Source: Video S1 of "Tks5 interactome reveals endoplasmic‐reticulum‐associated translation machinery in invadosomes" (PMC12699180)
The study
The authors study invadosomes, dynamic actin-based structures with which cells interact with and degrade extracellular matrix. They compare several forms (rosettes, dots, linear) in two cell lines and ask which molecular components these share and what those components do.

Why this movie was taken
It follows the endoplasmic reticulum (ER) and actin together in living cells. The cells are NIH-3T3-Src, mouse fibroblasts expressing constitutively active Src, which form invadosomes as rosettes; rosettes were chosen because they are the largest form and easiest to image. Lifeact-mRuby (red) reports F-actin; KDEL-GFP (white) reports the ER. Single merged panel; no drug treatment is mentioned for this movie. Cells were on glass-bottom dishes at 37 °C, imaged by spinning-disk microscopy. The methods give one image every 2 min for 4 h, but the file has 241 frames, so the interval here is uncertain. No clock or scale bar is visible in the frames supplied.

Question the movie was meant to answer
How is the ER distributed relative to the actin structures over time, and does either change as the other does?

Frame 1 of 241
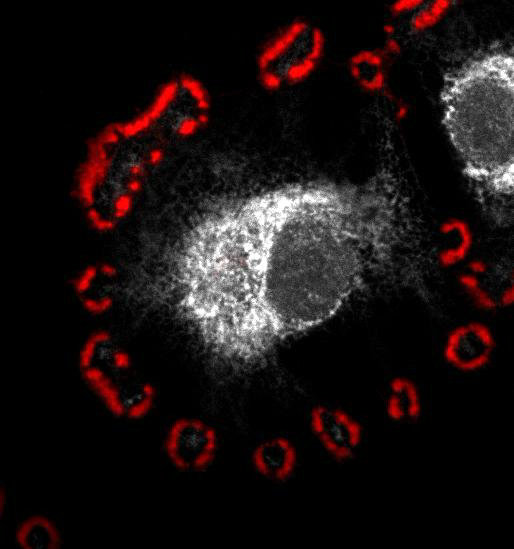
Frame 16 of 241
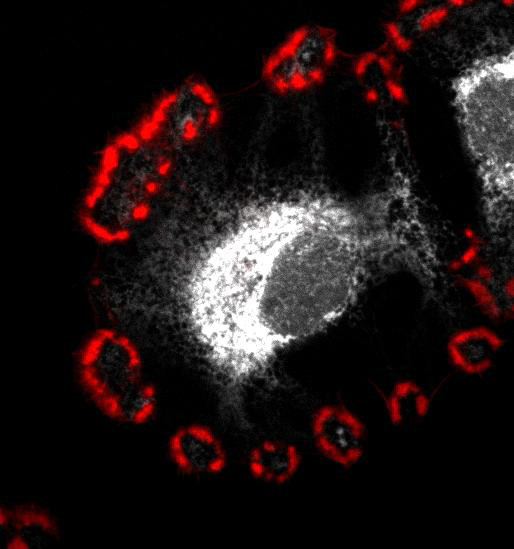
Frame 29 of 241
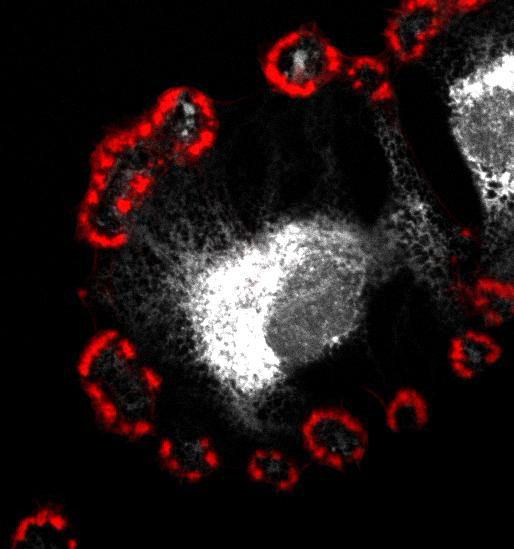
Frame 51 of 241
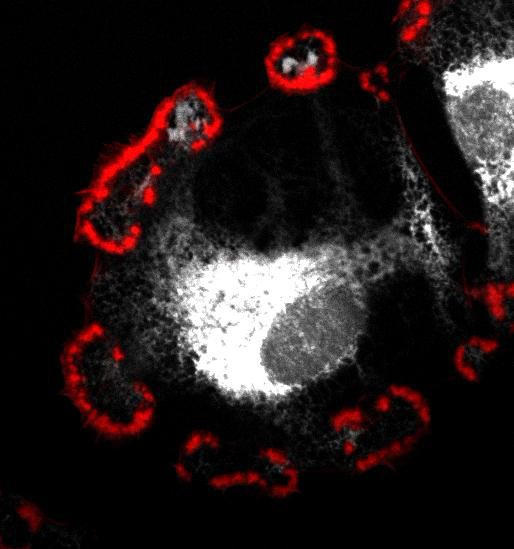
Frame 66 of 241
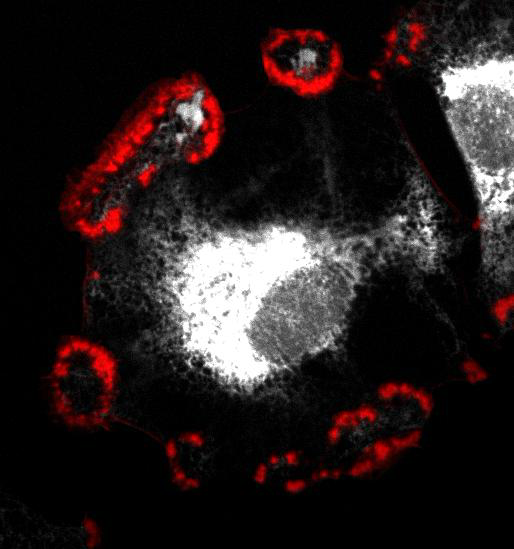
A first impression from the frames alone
Rosette cores hold ER islands that are often denser than the surrounding peripheral cytoplasm. Seen: KDEL-GFP signal reappears inside rings and crescents far from the nucleus, while the zone between them and the perinuclear mass is often nearly empty (frames 1, 35, 66, 81). Known: peripheral ER normally thins with distance from the nucleus, so local enrichment at the edge is unexpected. Inference: rosette cores may actively capture or retain ER, for example through contact sites or local microtubules. Alternatively, the cell is thicker there and more ER lies in the focal plane. The ER could supply proteases, lipids, calcium or local translation to the invadosome.

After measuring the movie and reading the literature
Actin rings at the cell edge contain ER
In one Src-transformed fibroblast, most of the actin rings used to dig into matrix hold more endoplasmic reticulum (ER) signal than the cytoplasm just inside them in the imaged plane; the authors already report this here and in a 2018 paper, and why it happens is not tested by the movie.

The main limit first: what would decide the cause, a z-stack of this cell with a cytosolic volume marker, or disruption of contacts or microtubules, is not available. The best substitute, diffuse Lifeact, came out against ER-specific enrichment in Video S2: the ER ratio beat the Lifeact ratio in only 1 of 8 ring events.

Invadosome rosettes are actin rings that Src-transformed fibroblasts press against their matrix. The first reader saw ER inside these rings, far from the nucleus, with a dark zone between. In the imaged plane that is right for most rings of this one cell. Counting open crescents too, the core was brighter than the belt on its nuclear side in 45 of 54 views over eight frames. The exceptions are small crescents, fragments of the lower-right ring, and the bottom ring late on. For closed rings it was 95% of 641 detections, median ratio about 3, but these are repeated views of mainly five sites, with site medians from 1.3 to 10.3. Removing the brightest rosette leaves a median of 2.5. Rosette-free edge, although nearer the perinuclear mass, is dimmer than cores, 12.7 against 46.8. Bleed-through is unlikely, since the ring itself is dim in the ER channel. Ratios are inflated by the clipped background.

The dark zone is less empty than it looks: with gain, soft ER bands run toward the rings. I infer that ER passes partly above the plane and enters the rosette. The focus measurement supports this only weakly, but the 2018 paper reports ER reaching the centre from the top, and the source shows 3D renderings and CLEM.

Repetition is weak. S3a and S3b are crops of this movie. In S2 cores exceed belts in 5 of 8 events. In S4 they do so in 82% of detections in frames 35-79 but 1 of 11 in frames 80-149.

Thickness alone is not excluded. Within S1 cores, ER patches do not follow Lifeact haze (correlation -0.15), and the published profile shows flat Lifeact where KDEL peaks; S2 points the other way. Active capture is untested.

Nothing is new in the observation. The source states enrichment inside the actin core, cites this video, describes ER arms across uneven cytoplasm, and plots it in Fig. 5A; fixed cells showed it in 2018. What remains is caution: the plotted rosette is the brightest, rings differ widely, two supplementary movies come from the same cell, and I found no thickness normalisation.

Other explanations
1) Thickness alone: the core is a deeper or lower-lying pocket with ordinary ER density. For: S2 Lifeact haze ratio is above the ER ratio in 7 of 8 events; in S1 red haze is also higher in cores than in the belt (8.7 vs 1.2), though the ring contaminates it. Against: within S1 cores, ER-bright pixels have less Lifeact haze than ER-dim ones at matched distance from actin (5.8 vs 10.4; correlation -0.15, 590 ring views); Fig. 5A shows near-flat Lifeact across one core where KDEL peaks. Not excluded: about 25%, and likely as a contributor.

2) Active capture by contacts or local microtubules, on top of the explanation above: untested, about 20% as an added mechanism.

3) Bleed-through or codec haze: against, since the ring itself holds less green signal (10.7) than cores (47.9), a check. Under 3%.

4) Display clipping: inflates ratios but does not reverse rank order. Under 3% as sole cause.

5) One bright ring drives the result: rejected, though it inflates the mean.

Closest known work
PMC12699180 (source, opened): same observation from the same movie. PMC5966458 (Ezzoukhry 2018, opened): 'a concentration of ER in the center of the rosette', with an orthogonal view of ER reaching the centre from the top; cited by the source as the fixed-cell precedent; not live. Nothing is left as new in the observation; only the cautions about spread between rings and missing volume control are added. PMC5828207 and PMC5765046 (not opened, abstracts' openings only): KDEL receptor signalling at invadopodia, and rosette fission; neither opening describes ER in rosette cores.

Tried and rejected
S3a and S3b as repeats: rejected, crops of S1. Lifeact haze as volume marker: ring haze contaminates it and S1 and S2 disagree. Fine-detail contrast as focus test: difference too small to decide. One dominant rosette: rejected. Bleed-through: rejected. First S2 measurement (core above belt in 62% of 91, median 1.16) used loose cores near actin and was replaced by a check. My earlier 'about a dozen rings' was wrong: track fragments come mainly from five ring sites. Closed-ring selection gave 95%; including crescents lowered it to 45 of 54.

